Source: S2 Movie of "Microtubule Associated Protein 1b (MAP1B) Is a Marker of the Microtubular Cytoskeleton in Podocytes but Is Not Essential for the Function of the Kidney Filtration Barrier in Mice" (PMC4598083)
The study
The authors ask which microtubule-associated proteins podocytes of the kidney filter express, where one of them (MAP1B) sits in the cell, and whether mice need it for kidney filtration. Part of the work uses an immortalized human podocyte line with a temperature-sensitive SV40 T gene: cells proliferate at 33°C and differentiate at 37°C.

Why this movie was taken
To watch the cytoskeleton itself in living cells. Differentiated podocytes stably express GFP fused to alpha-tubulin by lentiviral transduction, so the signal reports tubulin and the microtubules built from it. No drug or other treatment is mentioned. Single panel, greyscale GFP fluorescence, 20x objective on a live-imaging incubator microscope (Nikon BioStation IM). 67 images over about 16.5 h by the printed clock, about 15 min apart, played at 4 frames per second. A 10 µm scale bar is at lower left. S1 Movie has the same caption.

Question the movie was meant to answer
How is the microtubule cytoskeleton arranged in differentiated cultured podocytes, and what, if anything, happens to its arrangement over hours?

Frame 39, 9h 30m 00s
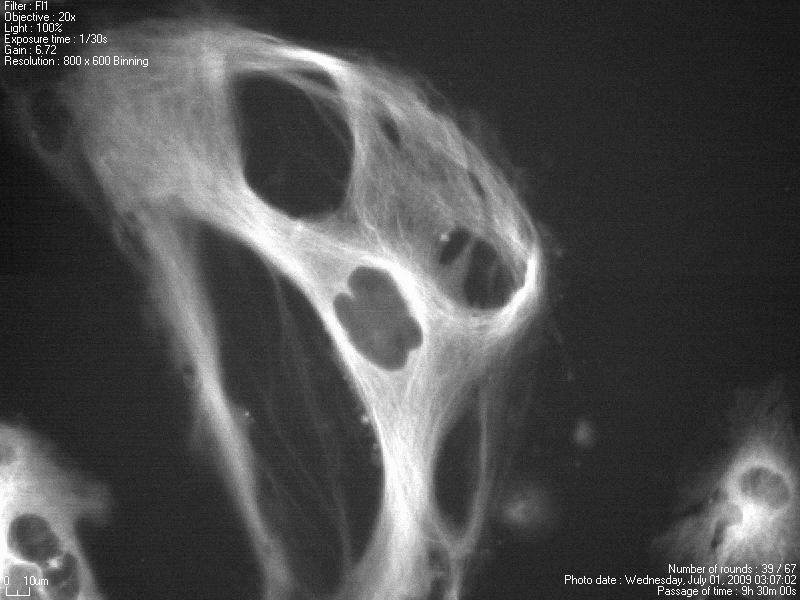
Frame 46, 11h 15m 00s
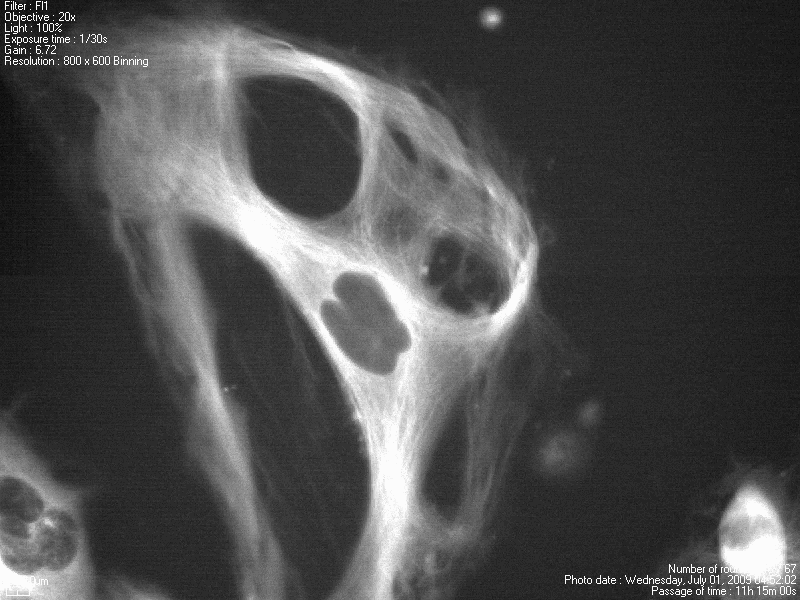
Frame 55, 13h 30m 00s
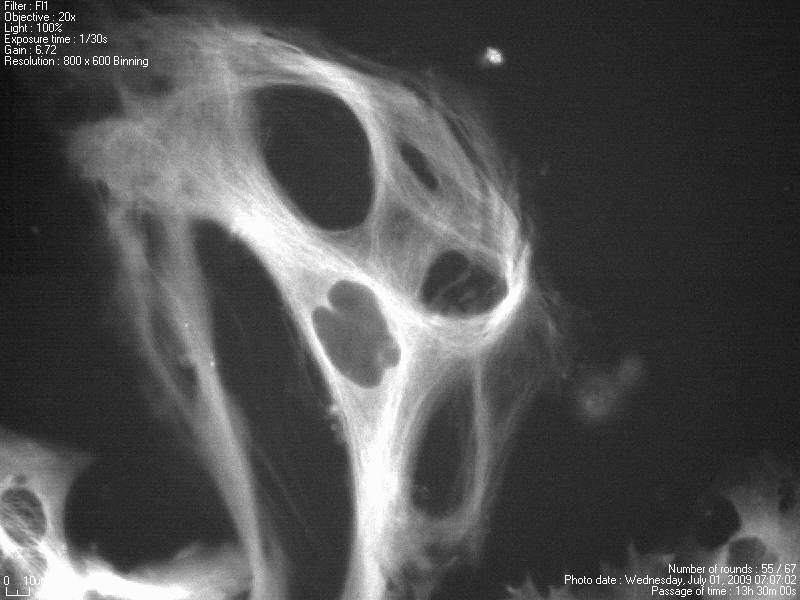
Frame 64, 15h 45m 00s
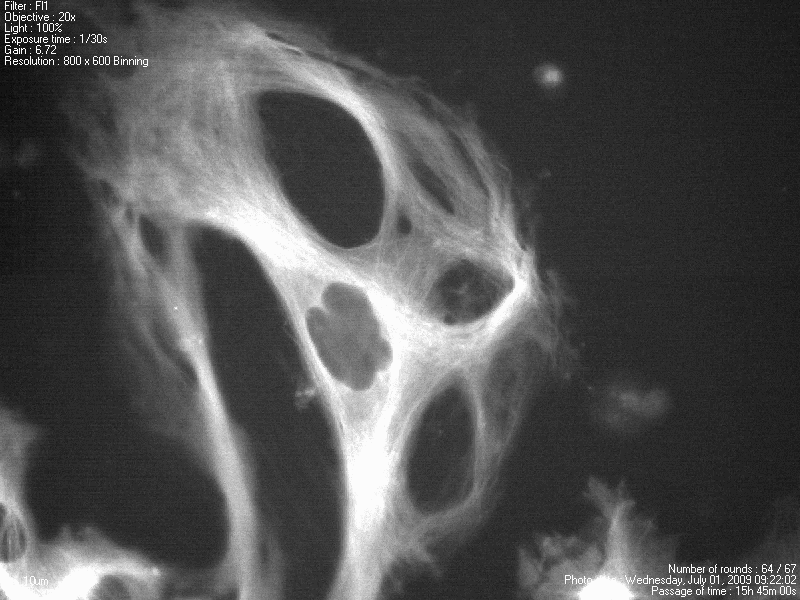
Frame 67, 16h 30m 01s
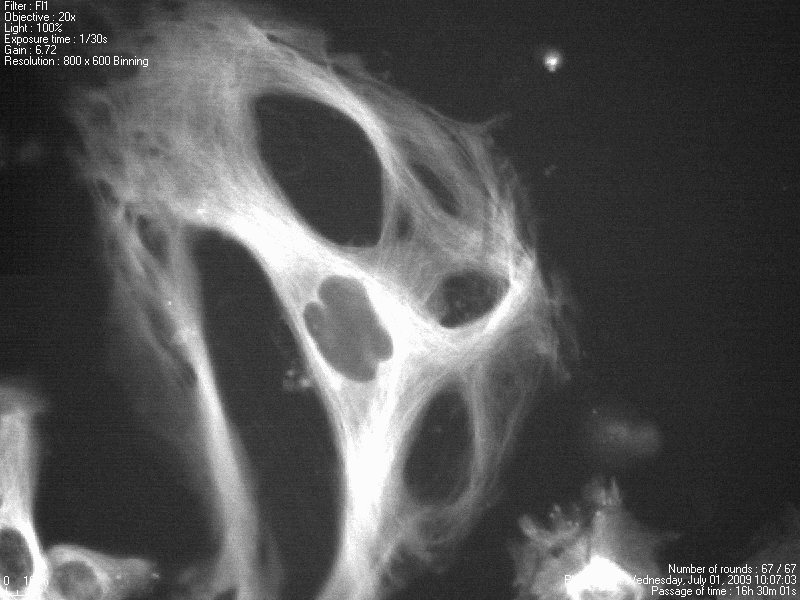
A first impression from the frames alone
New tubulin-poor windows appear inside a continuous sheet and grow between stable bundles. Frames: from about frame 50 a narrow slit between aligned tracts of the outer arc grows into a spindle-shaped clearing that persists to the end. By about frame 63 a separate small clearing appears in the sheet between the far-end and nuclear-side windows and stays. Both start within tubulin-positive sheet, not at the cell edge. Knowledge: in other cells, notably endothelium, thin sheets can open transcellular tunnels whose growth is limited by an actomyosin rim. Inference: the windowed layout may arise by repeated nucleation of tunnels or locally thinned cytoplasm, with microtubule bundles setting where opening stops. The alternative is filaments sliding apart in intact cytoplasm.

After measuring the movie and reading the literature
Microtubule-poor gaps open inside a kidney cell's sheet
In one cultured kidney podocyte, two small patches poor in microtubules appeared inside a continuous part of the cell and stayed to the end of the movie; fixed cells in the same paper have similar patches that still contain actin, so they are more likely microtubule-free cytoplasm than holes, though this was not tested in the filmed cell.

The decisive test could not be run: the filmed cell has no membrane, actin or medium-dye channel, so whether its clearings are holes is inferred from other cells.

Differentiated podocytes in culture are broad thin cells in which microtubules gather into tracts and leave dark windows. The first reader proposed that new windows nucleate inside a continuous sheet late in S2 Movie and resemble transcellular tunnels.

Both named clearings are real (2 of 2, one cell), but the dating needs correction. The spindle in the outer arc appears at frame 36 (about 8 h 45), some 3.5 h earlier than stated, at a site already faintly thinned. Its floor drops from 0.68 of the sheet signal at frame 34 to 0.32 at frame 38, and its area peaks near frame 56 at about 120 um2. It does not grow to the end; its final size depends on the threshold. The smaller clearing appears at frames 61-62 and reaches about 27 um2. Both are closed off at sheet-level brightness in every frame sampled (11 of 11 and 7 of 7), which supports birth within the sheet. A third, at about frames 41-50, filled in again. Focus and bleaching are steady.

The one other tubulin movie shows comparable events in a second cell: one window grew and was refilled by frame 29, another formed by enclosure near the edge. Windows there are reversible and arise in more than one way.

The tunnel interpretation is not supported. In both fixed cells displayed, tubulin windows carry phalloidin signal (S3A Fig; Fig 3B), including a small spindle-shaped slit beside a large window. The text calls them 'spared cytosolic areas'. Slow birth and a life beyond seven hours differ from transient endothelial macroapertures. I put continuous, microtubule-poor cytoplasm at about 70%. Against this stand the smooth closed outline, which suits a hole equally well, and a floor that haze leaves undecided. The cause, and the reader's idea that bundles limit growth, are untested.

In the actin movie, sharp dark ellipses open between stress fibres within one 15 min interval, close and reopen (frames 40-47), darker than fibre-crossed dim zones. These are better tunnel candidates, but they come from one cell that collapses at frames 48-50, so stress is a serious explanation.

The paper reports the phenomenon in general terms; only individual timings are added. Membrane, tubulin and actin markers in one cell, with dye in the medium, would settle it.

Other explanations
1. True transcellular openings nucleated in the sheet (first reader), about 20%. For: enclosed from first detection in 11 of 11 and 7 of 7 sampled frames; smooth outline; one podocyte in S3 shows sharp dark ellipses between stress fibres. These go from none detected at f39 to 3068 px at f40, are gone at f42, 2865 px at f43, nearly gone at f44, 3217 px at f46; floor 8.6-10.3 against 16-20 for dim zones and 4 outside, enclosed at levels 23-39. Against: those change within 15-45 min, whereas A grows over 5 h and lasts at least 7.75 h; fixed windows contain phalloidin. Slow, stable openings cannot be excluded. The S3 cell collapses at f48-50, so its openings may be stress tears.
2. Bundles sliding apart without tubulin loss: a form of the best explanation, inside its 70%.
3. Enclosure by growth of surrounding tracts: seen for one S1 clearing; not for A or C within 15 min sampling; about 3%.
4. Vacuole or overlying body: about 5%; not testable without transmitted light.
5. Focus, bleaching or display artefact: about 2%.

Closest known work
Nearest: PMC4598083 (source, opened). Same cells and movies; states that the microtubule skeleton is dynamic with spared cytosolic areas and shows actin across them. Left as new: only the timing and size of individual births and refills (2 lasting, 1 transient, in 1 cell).
PMC5490010 (opened, first part): transendothelial macroapertures; enclosed, transient, up to about 10 um radius, actomyosin cable, lamellipodial resealing after RhoA inhibition or raised cAMP. Differs: endothelium, toxin, true holes.
PMC10959525 (opened by keyword): caveolin-1 limits tunnel widening; tunnels transient, after loss of RhoA-driven stress fibres. Differs as above; the S3 gaps lie between visible stress fibres.
PMC4557973 and PMC8794918 (opened by keyword): podocyte microtubule regulation (everolimus; tau); passages read show no live tracking of microtubule-free areas.
PMC5577297: title and abstract only, not a test.

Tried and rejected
Floor of A against outside background and the large window: undecided. Signal conservation around A, to separate sliding from loss: the patch moves, inconclusive. Focus, bleaching and duplicated frames: not found. Infolding from the cell edge: not found for A or C. Rim curvature was estimated from fitted ellipses only; it does not discriminate between a hole and cytoplasm. Tracks of B before f39 and after f50 jumped onto A and were discarded. Areas above 20,000 px in the S1 tracks are leaks into background and were not used. Pixel measurement of the phalloidin figures was not possible, since they are not in the sandbox. Searches for spontaneous podocyte transcellular holes found no direct match.

